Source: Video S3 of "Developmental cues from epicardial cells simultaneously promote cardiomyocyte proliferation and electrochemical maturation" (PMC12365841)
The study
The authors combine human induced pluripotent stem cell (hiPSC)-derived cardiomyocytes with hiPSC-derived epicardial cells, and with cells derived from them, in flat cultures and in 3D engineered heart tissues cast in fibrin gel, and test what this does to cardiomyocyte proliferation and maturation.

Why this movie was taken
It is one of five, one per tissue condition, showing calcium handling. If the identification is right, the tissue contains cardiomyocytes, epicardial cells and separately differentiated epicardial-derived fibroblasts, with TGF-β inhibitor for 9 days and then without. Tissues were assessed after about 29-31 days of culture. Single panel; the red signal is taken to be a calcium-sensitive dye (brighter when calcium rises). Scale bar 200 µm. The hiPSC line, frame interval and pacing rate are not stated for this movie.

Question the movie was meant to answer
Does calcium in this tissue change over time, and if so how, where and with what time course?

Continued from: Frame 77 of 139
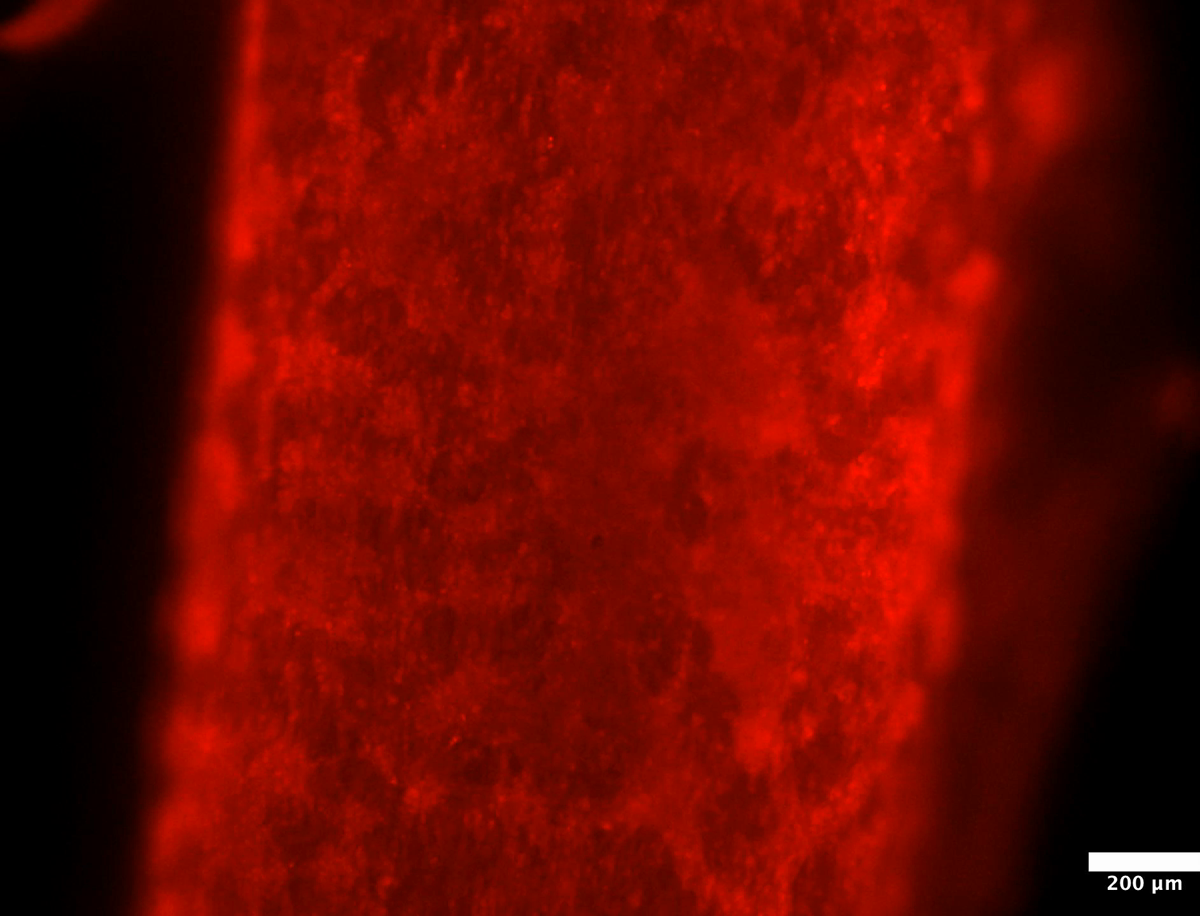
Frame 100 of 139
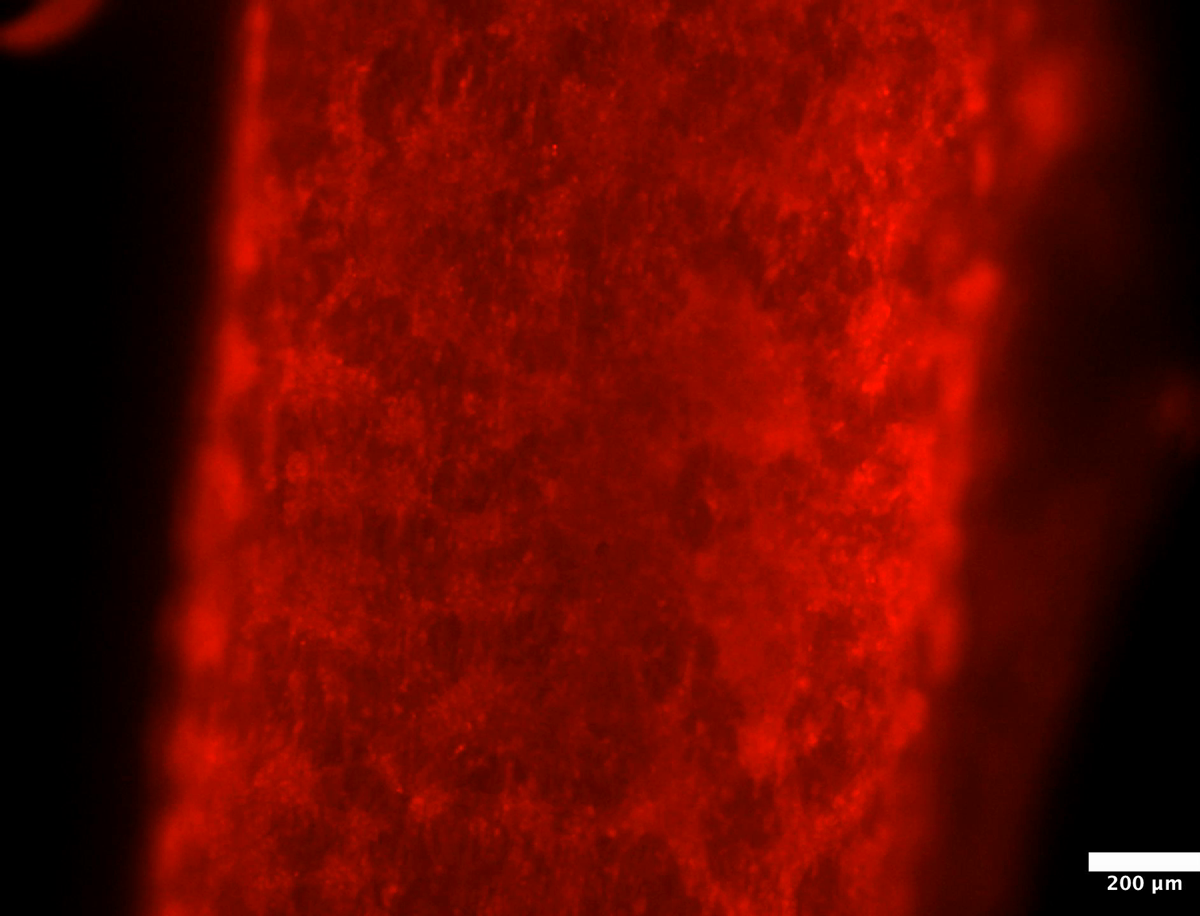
Cardiomyocytes hold the same coordinated calcium rhythm for roughly three more beats, so the tissue is in a steady state rather than tiring. In the latest beat, dye signal is already falling at frame 93, reaches its low near frame 96, climbs through frames 97 and 98 to a peak near frame 99, and begins to ease at frame 100. The lows near frames 54, 75 and 96 are 21 frames apart, which puts the period at about seven frames. Both margins and the interior still change together. Peaks stay within about 2% of those before the strand left, except beside its former place, where the margin remains dimmer but keeps the same rhythm.

The rise takes about three frames, leaving about four for the fall. This supports release being slightly faster than clearance, but one-frame sampling still cannot give a reliable clearance rate.

Just past the peak, cells lie about 12-18 µm along the long axis from their frame 77 position, when calcium was rising. That offset resembles the one between frames 31 and 56, so the mechanical response to each transient probably remains similar too.

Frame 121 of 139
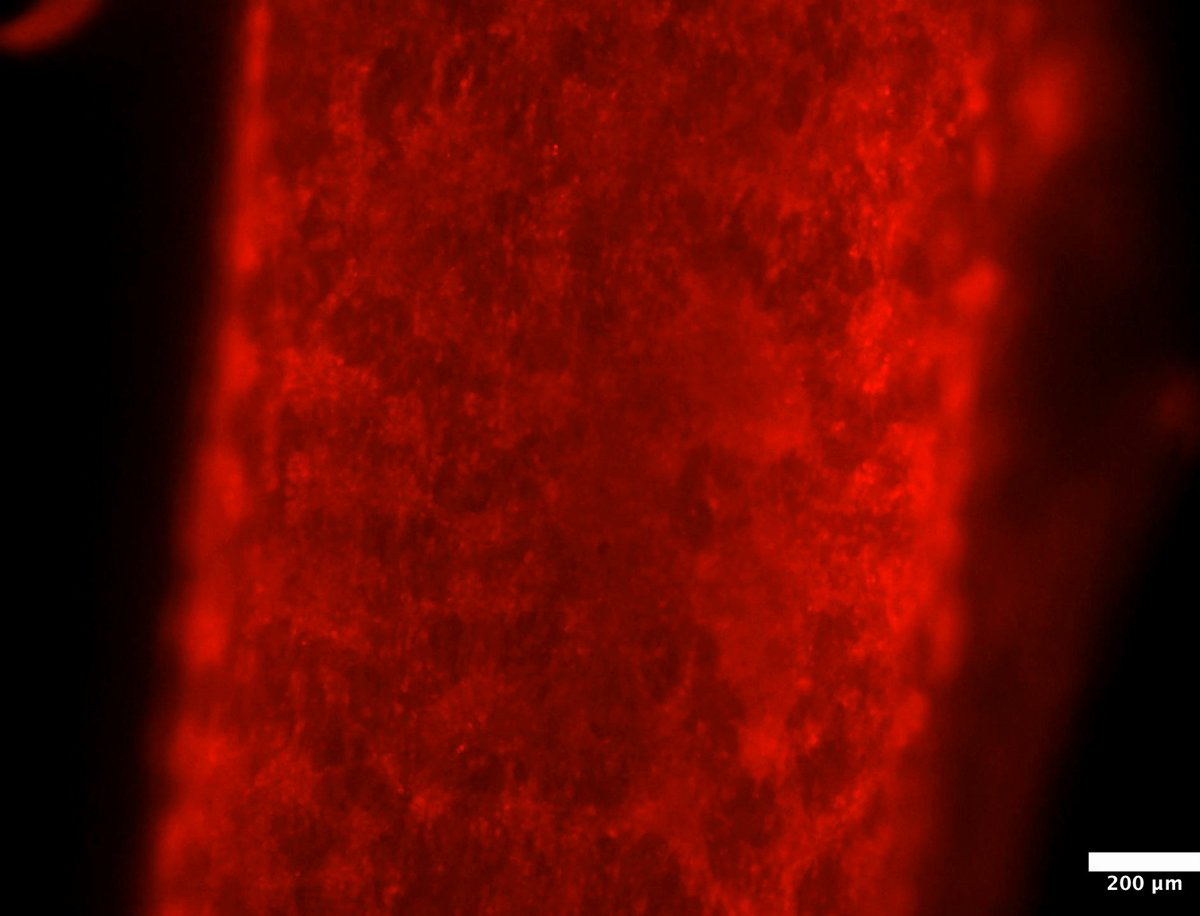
Cardiomyocytes continue the same tissue-wide calcium cycle, about three beats further on, with no sign of failing release, calcium overload or lost coupling. Dye signal falls through frames 114 and 115 to a low at frame 116, climbs to a broad peak around frames 119-120 and is declining again at frame 121. Counting from the low near frame 96, the period is still just under seven frames, and both margins and the interior change together.

Frames 100 and 121 catch nearly the same phase just after a peak: cells match in position within a few micrometres, so each beat brings the tissue back to a similar degree of shortening. Frame 121 is slightly dimmer, and the period explains it: three beats take a little less than 21 frames, so frame 121 falls later in the decay. Bleaching need not be invoked.

Because the period is not a whole number of frames, each beat is sampled at slightly different moments, and here the frames straddle both the low and the peak. The rise of three to four frames in this beat is therefore no evidence against the earlier beats. Taken together, the beats so far still show calcium rising in about three frames and falling in nearly four, with a sharp low and a rounded top. Release is modestly faster than clearance, and the next beat begins before the decay levels off.

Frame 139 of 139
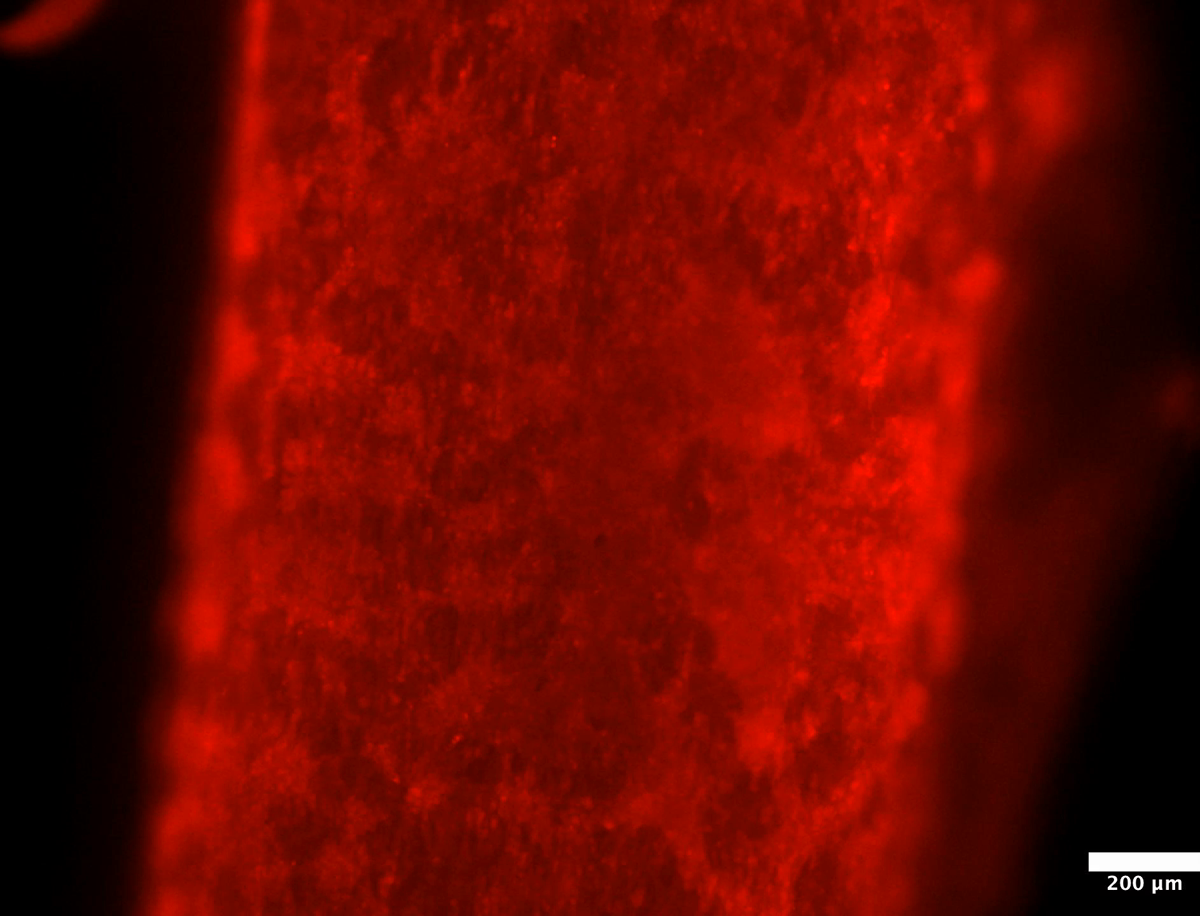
Cardiomyocytes finish the movie still cycling calcium together, with the next transient well under way. Dye signal peaks at frame 133, falls across both margins and the interior to a low at frame 137, and has climbed most of the way back by frame 139. Measured from the low near frame 6, this is about 19 cycles at just under seven frames each, with no clear loss of amplitude or coupling. Pacing is the likelier source of such regularity: the tissues in the study's four other movies repeat at the same 6.9-frame period, which independent pacemakers would hardly share if the frame rate is also the same.

Frame 139 is only slightly brighter than frame 121, yet cells lie roughly 12-20 µm apart along the long axis, furthest beside the margin that lost the strand and least toward the brighter margin. Calcium was falling in a displaced, contracted tissue then; now it is rising before much movement. This lag fits troponin activation and force trailing calcium release, and it argues that motion or focus alone does not create the dye cycle. The fall takes about four frames, still too coarsely sampled to judge SERCA or exchanger speed.

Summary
Cardiomyocytes in this engineered strip work as one excitable unit. In heart muscle generally, L-type calcium entry triggers sarcoplasmic reticulum release, calcium activates contraction, and SERCA and the sodium-calcium exchanger then clear it. Here the dye signal is rising at frame 1, peaks at frame 2, falls to a low at frame 6 and rises again by frame 8. It then repeats to the end, with lows near frames 27, 54, 75, 96, 116 and 137: about 19 cycles of 6.9 frames. Both margins and the interior brighten and dim together, to within about a quarter of a frame, probably because gap junctions spread excitation faster than the frames can resolve.

Each cycle also slides cells and matrix along the strip, by roughly 25 µm beside one margin and 15-17 µm beside the brighter margin, but almost equally from end to end. The visible length therefore hardly shortens; most of the motion is probably pull from muscle or attachments out of view. The tissue is near its relaxed position while calcium rises (frames 56, 77, 139) and fully displaced just after the peak (frames 4, 31, 100, 121), so force trails calcium, by a little over one frame. Neither rhythm nor movement visibly weakens.

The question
Yes, assuming the signal is a calcium dye: calcium rises and falls rhythmically and in step across the visible tissue. Frames 1-8 show the first peak, fall and renewed rise, frames 23-31 a full cycle, and frames 93-100 and 133-139 its persistence. With all beats overlaid, the signal peaks about 30% above its low, rises in about three frames and falls in nearly four. It turns sharply at the low without a resting plateau, so each beat starts before the decay has levelled off.

The answer is partial. The frame interval is unknown, so these times cannot be put in seconds, a true resting level is never seen, and regular skipping of beats by the camera cannot be excluded. The study's four other movies repeat at the same 6.9-frame period, which makes shared pacing likely if their frame rate is the same; the movie itself shows no stimulus. It cannot identify cell types or, alone, show any effect of epicardial cells.

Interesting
1. The loose strand beside one margin brightens and dims in step with the tissue but hardly moves with the beat. It creeps about 30 µm along the strip over 70 frames, slips a further 40 µm at frame 71 and swings away by frame 76, while beating continues. Repeated tugging may have worked a weak attachment loose, and the strand may hold coupled cardiomyocytes. The movement is clear, the cause a guess, and scattered light could add to the pulsing. Its loss also leaves the adjoining margin dimmer, which should not be read as lower calcium. Faster imaging with troponin and connexin-43 staining would test this.

2. Much of the signal does not cycle: the lows stay bright, and small specks change less than their surroundings. This could reflect non-beating cells, compartmentalised dye or calcium that never reaches rest between beats. Confidence is moderate that this signal exists, low on its source. The specks also argue against flickering illumination as the cause of the cycle. A ratiometric or cardiomyocyte-restricted indicator, and slower pacing, would separate these.

3. Movement differs between the two margins although calcium looks synchronous, so one side is sheared past the other in each beat. Stiffness, attachment or cardiomyocyte density may differ across the strip. Confidence in the difference is high, in its cause low. Whole-strip strain mapping, with matrix and cardiomyocyte staining, would test it.

